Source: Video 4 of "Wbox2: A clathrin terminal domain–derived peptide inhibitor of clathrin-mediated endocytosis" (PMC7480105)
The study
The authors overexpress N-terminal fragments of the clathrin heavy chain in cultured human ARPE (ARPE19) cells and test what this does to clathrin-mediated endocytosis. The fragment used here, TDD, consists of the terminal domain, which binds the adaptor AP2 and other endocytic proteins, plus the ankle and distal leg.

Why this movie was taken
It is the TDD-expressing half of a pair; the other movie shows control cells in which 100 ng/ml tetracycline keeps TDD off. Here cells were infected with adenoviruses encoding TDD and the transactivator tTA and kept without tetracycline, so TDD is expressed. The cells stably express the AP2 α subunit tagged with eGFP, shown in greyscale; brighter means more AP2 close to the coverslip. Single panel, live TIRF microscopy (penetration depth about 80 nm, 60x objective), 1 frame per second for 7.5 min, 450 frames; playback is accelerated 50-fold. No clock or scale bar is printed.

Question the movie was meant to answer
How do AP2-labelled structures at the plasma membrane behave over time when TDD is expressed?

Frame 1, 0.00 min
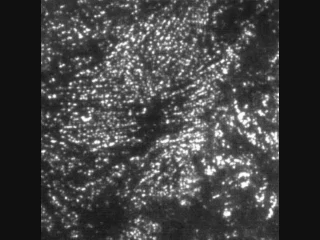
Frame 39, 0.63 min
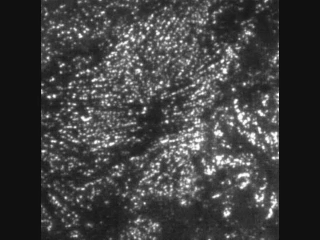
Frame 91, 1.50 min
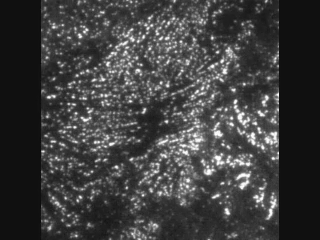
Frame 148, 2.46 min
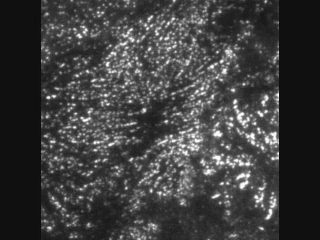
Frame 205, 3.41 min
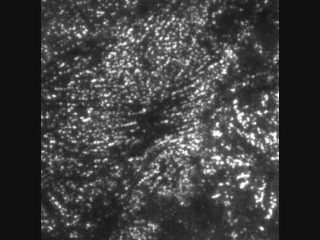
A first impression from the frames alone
Several large AP2 patches resolve into separate beads over minutes without leaving the membrane. Seen: near-solid patches become beaded at several sites. The end cluster of the band is nearly solid at first and is a row of separate puncta by about 4 to 5 min, the curved patch goes from smooth arcs through a C to a group of beads around a darker centre, and the compact cluster loosens late. AP2 is largely kept in place. Inference: a flat lattice may be breaking into pit-sized domains that cannot finish, or AP2 may be concentrating from a broad patch into discrete coats. This would show that plaque fragmentation and coat release are separable steps, with only the second strongly slowed. Better focus could also make patches look beaded, though the nearby lobe grows hazier over the same time.

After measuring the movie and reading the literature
Two AP2 patches loosen; most do not
In cells making a clathrin fragment, one of three named bright patches of an endocytic adaptor lastingly loosens into dots while keeping its brightness, but images sharpen at the same time and large patches overall gain dots no more often than they lose them (9 gained, 13 lost, of 42).

AP2 marks the places where a cell builds clathrin coats. When the clathrin fragment TDD is made, many of these places stop turning over. The first reader saw several large AP2 patches become strings of beads without leaving the membrane, and suggested that plaques fragment while coat release is blocked.

The deciding count goes against a general effect. With images blurred to equal sharpness, 9 of 42 early patches gained beads, 13 lost beads and 20 did not change. The tests that would show a lattice breaking, a clathrin channel and electron microscopy or super-resolution of the same patches, cannot be run on this movie.

At one of the three named sites the observation holds. The end of the horizontal band goes from a lobed mass to separate puncta, gaps opening from about frame 170 to 230 between beads that hardly move, while its AP2 signal is about the same at the end as at the start (the brightest pixels are clipped). After matching sharpness it rises from 4.8 to 8.4 peaks, more than all but 2.2% of comparable boxes in the movie. A right-edge arc that I picked myself rises from 5.4 to 9.4, at the 5% tail. Both were picked for beading, so such tails are less striking than they look. The curved patch gains nothing lasting and partly re-merges, and the compact cluster closes from an open ring.

Sharpness matters: isolated puncta narrow from sigma about 1.17 to 1.02 pixels.

Some results lean the other way. Late-chosen patches gain more often (19 against 11), as selection would produce; control Video 1 flips in the same way. The TDD clathrin movie leans towards gain (22 against 13) and keeps leaning with masks from the middle (18 against 6), so a weak tendency there is not excluded. SNX9 knockdown gives 17 against 11 of 62 and Wbox2 3 against 9 of 19; the AP2 control has only four large patches.

The best reading is that the patches are crowds of long-lived AP2 structures near the resolution limit, rearranging both ways and seen better as the image sharpens. That they are single coats is inference. The source paper reports static AP2 structures and slowed exchange, and I found no mention of beading. Large clathrin structures dividing live is known (PMC9576739), as are plaques breaking up and clumps of pits building up when dynamin is blocked (PMC5511353). What is left as new is one patch, perhaps two, with the cause unknown. I score it low.

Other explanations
1. Real division of a continuous flat lattice at the band end/arc (about 12%). For: signal kept; rise survives sharpness matching; gaps open between stationary beads; Video 2 leans the same way. Against: 9 of 42 gain, 13 lose; already lobed at frame 1; 2 of 3 named sites do not follow; arc is within 5-7% tail and ordinary at 270-360. Deciding tests (clathrin channel, super-resolution or electron microscopy of the same patches, fixed beads) cannot be run on these files.
2. Sharpness alone (about 10%). For: puncta sharpen in the same minutes; blurring a late frame by 0.65 px brings the band end from 13 to 8 peaks. Against: that blur overshoots (sigma 1.34 vs about 1.17); with measured matching the band end still goes 4.8 -> 8.4. Matching is global, so local focus differences are not excluded.
3. AP2 condensing from a broad membrane pool (about 3%). For: raised AP2 background under TDD (paper Fig. 5D). Against: patches already compact and bright at the start; local depletion not measured.
4. Clipping hiding gaps: can contribute in curved and compact patches (up to 17 and 11 near-clipped pixels), hardly in the band end (0-4).

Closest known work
Nearest: PMC9576739 (opened in passages): live TIRF of PtK2 cells shows large clathrin structures dividing into smaller units after CK-666 washout, cortactin in the clefts, units later departing one by one; electron microscopy shows the lattices. Same: large structures into smaller units over minutes. Different: clathrin label, Arp2/3 recovery, units leave.
PMC5511353 (opened in passages): plaques fluctuate in shape and density and sometimes disassemble into smaller structures; Dynasore makes clumps of pits at the expense of plaques. Same general idea as pits forming from a plaque without leaving. Different: HeLa, clathrin, dynamin block.
PMC2731173 (opened in passages): pits versus long-lived plaques; no retained beading in the passages read.
PMC8979592 (search opening only, not opened): simulated lattices disassemble when adaptors are scarce.
PMC7480105 (source, opened): static AP2 under TDD.
Left as new: only one clear patch (plus one weaker) beading in place under TDD, cause unknown.

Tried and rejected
Band-pass texture rose in every movie forward and reversed: selection, not used. Unmatched peak counts depend on sharpness. Fixed-threshold components at the band end went 5 to 7 to 3: depends on brightness. Second moments show no general spreading. Hand-interpolated blur in a check for named boxes was replaced by measured matching. Searches on splitting, merging, plaque-derived pits, AP2 without clathrin and terminal-domain inhibition found no report of AP2 patches beading under TDD.

